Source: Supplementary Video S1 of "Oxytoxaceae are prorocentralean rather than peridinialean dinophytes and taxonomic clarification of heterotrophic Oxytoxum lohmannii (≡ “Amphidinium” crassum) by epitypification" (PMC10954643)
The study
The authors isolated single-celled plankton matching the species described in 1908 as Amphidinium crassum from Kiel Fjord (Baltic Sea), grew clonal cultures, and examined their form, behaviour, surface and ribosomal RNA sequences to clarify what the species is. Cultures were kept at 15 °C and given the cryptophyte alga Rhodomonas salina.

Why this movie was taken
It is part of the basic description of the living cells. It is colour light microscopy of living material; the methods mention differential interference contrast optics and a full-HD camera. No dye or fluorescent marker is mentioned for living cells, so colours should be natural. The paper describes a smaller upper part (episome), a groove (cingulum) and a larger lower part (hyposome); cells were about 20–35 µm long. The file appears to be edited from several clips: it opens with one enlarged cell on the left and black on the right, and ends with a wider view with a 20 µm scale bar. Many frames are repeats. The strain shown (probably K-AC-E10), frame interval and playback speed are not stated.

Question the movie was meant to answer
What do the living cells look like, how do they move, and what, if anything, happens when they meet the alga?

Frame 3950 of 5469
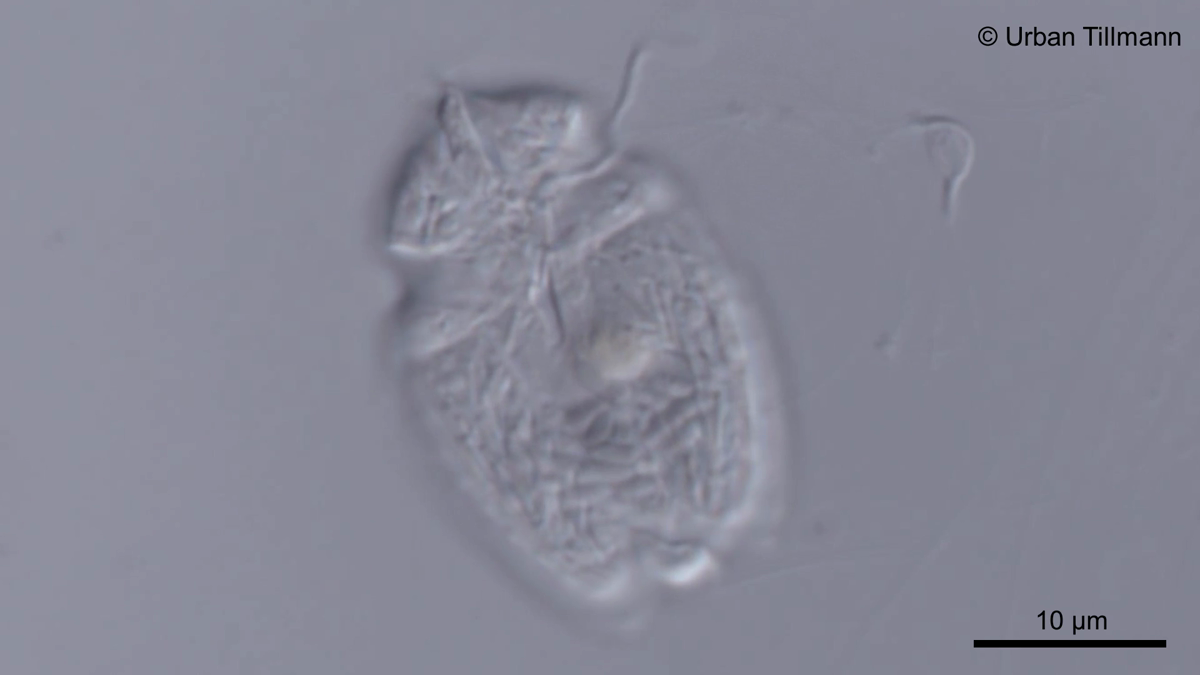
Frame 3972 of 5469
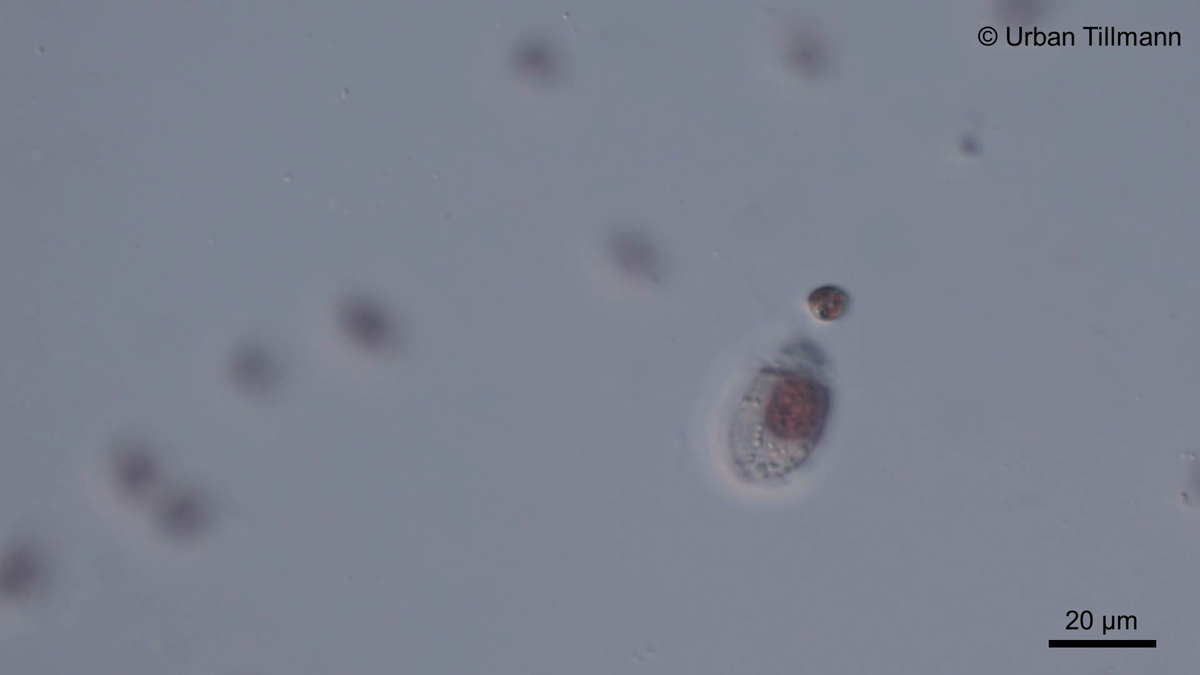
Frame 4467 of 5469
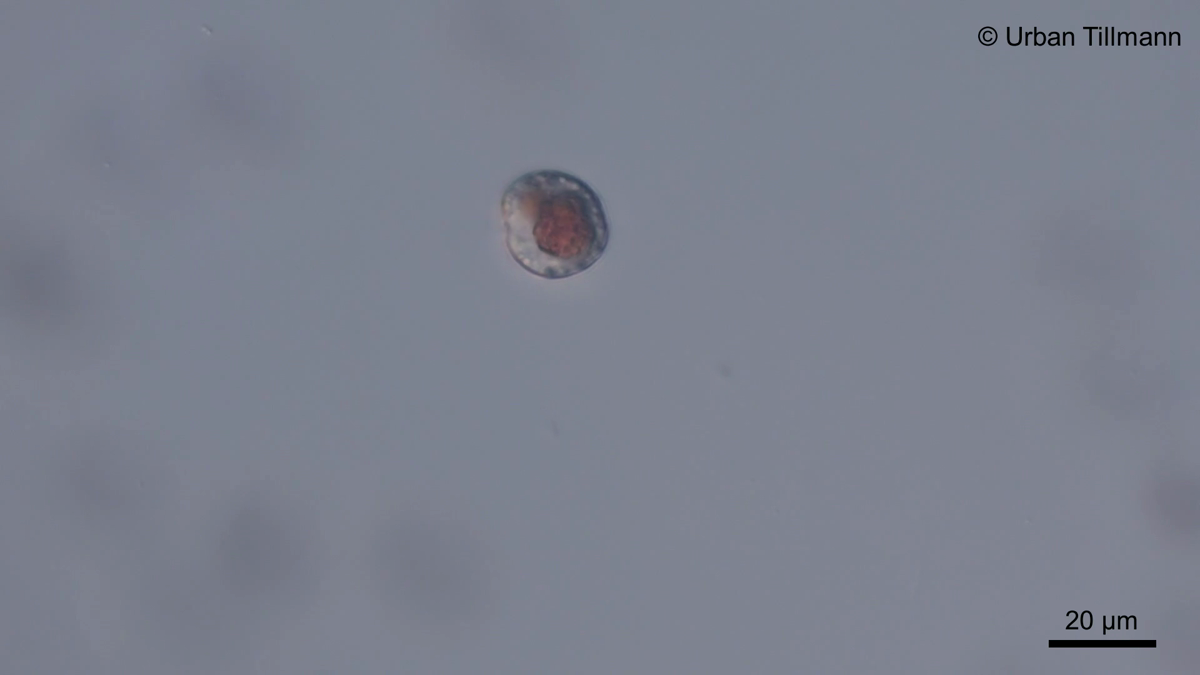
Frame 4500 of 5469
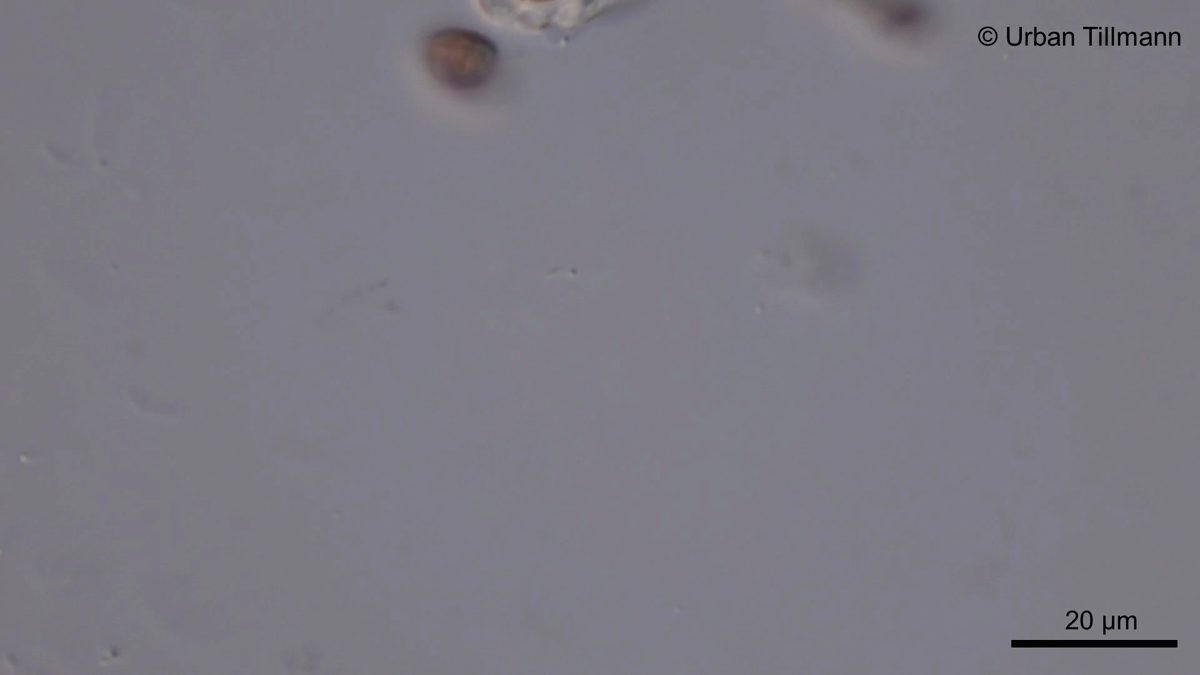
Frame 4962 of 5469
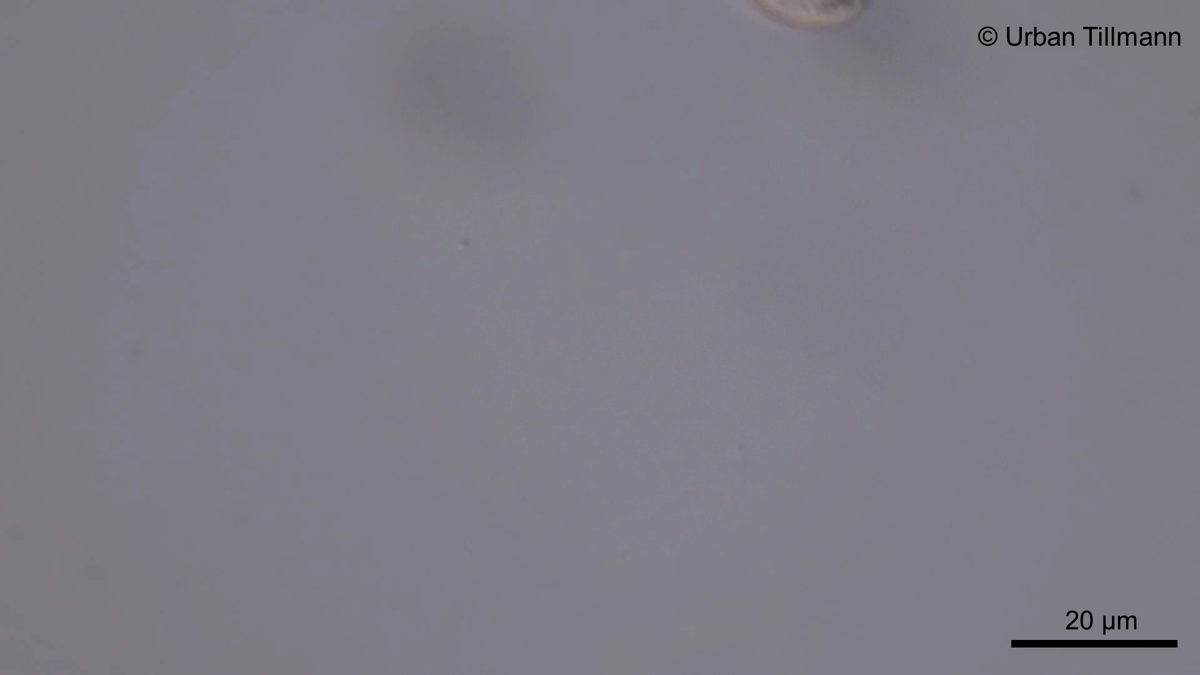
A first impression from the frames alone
Prey is held at a distance and towed before it is drained. Frames: at 3972 a sharp alga sits a few micrometres beyond the episome tip. My notes record a faint strand at about 4001-4011, and a strand about 4-5 µm long at about 4561-4601, when the predator backs away and the alga follows while a deeper alga keeps its place. By 4677 the alga is against the episome. The prey is therefore mechanically tethered before contents flow. Established: some dinoflagellates use a separate capture filament, while others use the peduncle itself. Inference: the movie labels a peduncle but names no capture thread, so a two-step capture is possible.

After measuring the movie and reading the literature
Feeding tube probably tethers algae before draining them
In the clearest of three filmed captures, a small predatory plankton cell drags its algal prey on a colourless stalk about one micrometre thick before coloured contents flow, and the stalk is most simply its known feeding tube.

Two limits come first. The pale strand was never followed unbroken into the pigment-filled feeding tube, because focus drifts and the prey hides the junction; and only every tenth frame was available. Identity of the strand is therefore inferred.

Does this predator bump into a Rhodomonas and suck, or secure it first? In 2 of 3 filmed captures a colourless link spans a gap before any colour enters the predator; the third starts too late to tell. It is clear in one capture. There the link crosses about 3-4 µm of water and is about 1 µm wide in 5 of 5 sampled frames, a value that survives shifting the measuring line. In the same capture predator and prey make matching back-and-forth steps of up to 13-14 µm (vector correlation 0.93, 19 steps), while a background alga is nearly still. This is towing in 1 of 3 captures. In the first capture the match is weaker (0.65, 12 steps), and the alga swings 17 µm sideways while the predator's vacuole hardly shifts; there the prey pivots round the tip rather than being simply dragged. The third gives 0.73 over 7 steps, without a still reference. Visible pigment enters the column later, at 4181 and 4741; colourless flow before that is untested.

The suggested two-step capture with a separate thread is not supported. The pigmented neck is of similar width (0.96-1.26 µm) on the ventral side of the episome, and after a later meal a prey-free strand still projects from the tip. Not everything fits: the labelled peduncle measured 0.6 µm and the bare strand 0.69 µm in one of two frames, so width alone proves little. A faint second line in two frames could not be told from background. A bundle of ejected fibres, which Fig. 7 shows to exist, remains possible.

The paper already reports that an extruded peduncle attaches to one alga, which is then drawn in within 25-55 s, and Fig. 1Y-Z shows the tube and uptake. Figs 5, 6A-G, 7 and 14 add anatomy only. The nearest other opened paper, on Prorocentrum, has contact and docking before sucking, with mucus traps holding prey. What is left is a modest detail: the tether's size and one clear tow. Full-rate, high-magnification imaging from docking to drainage, or electron microscopy at the tether stage, would decide between one organ and two.

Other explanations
(1) Separate capture filament, then peduncle: about 8%. For: colourless link precedes pigment flow in 2 of 3 captures; a faint second line is visible by eye at 4561 and 4631. Against: a profile across it at 4561 gave contrast 1.7 against 0.15-0.99 for shifted lines, and 2.7 at the matching places in 4571 and 4581 where no line is seen, so the test does not separate it from background. Untested by electron microscopy.
(2) Trichocyst bundle or mucus: about 8%. For: Fig. 7D and F show ejected fibres and bundles, so a bundle could reach an optical width near 1 µm. Against: single fibres are 80-110 nm; a similar strand remains at the tip in 5391-5401.
(3) Prey's own flagella or ejectisomes, or flow alone: about 4%. For: in capture 1 the prey swings by 17 µm while the predator hardly shifts sideways, so a live, swimming prey contributes there. Against: in capture 2 prey copies back-and-forth steps while algae nearby stay.

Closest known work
Nearest: PMC10954643 (source, opened): same behaviour and cells, extruded peduncle attaches to one alga, then contents are drawn in. Left as new: only the description of a visible 3-4 µm tether about 1 µm wide and towing, clear in 1 capture. PMC10384473 (opened): Prorocentrum pervagatum, apical contact, peduncle attachment over several seconds, then sucking; differs in that mucus traps hold the prey. PMC6843895 (opened): Phalacroma pierces a ciliate with a peduncle; no tow filament in the returned passages. PMC13498770 (opened): Aduncodinium-like species, feeding not observed. PMC13079687 (opened): review, myzocytosis by peduncle, no tow filament returned. Tow or capture filaments in other dinoflagellates are general field knowledge; ten searches gave no open paper on them to read.

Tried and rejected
Independent motion of prey and predator: not the case in capture 2; partly the case in capture 1, where prey swings sideways. Strand as background: rejected by an empty line and line jitter. Stage motion as the cause of joint movement: rejected in capture 2; in capture 1 only to about 4071, since the field shifts afterwards and template matching fails from 4101. Second thread: profile test not discriminating. Falling vacuole-to-prey distance (23.4 to 14.3 µm) not used as proof of reeling in, because the vacuole moves inside the cell and distances in captures 1 and 3 do not fall steadily. Post-feeding crops in a check missed the image and were redone.

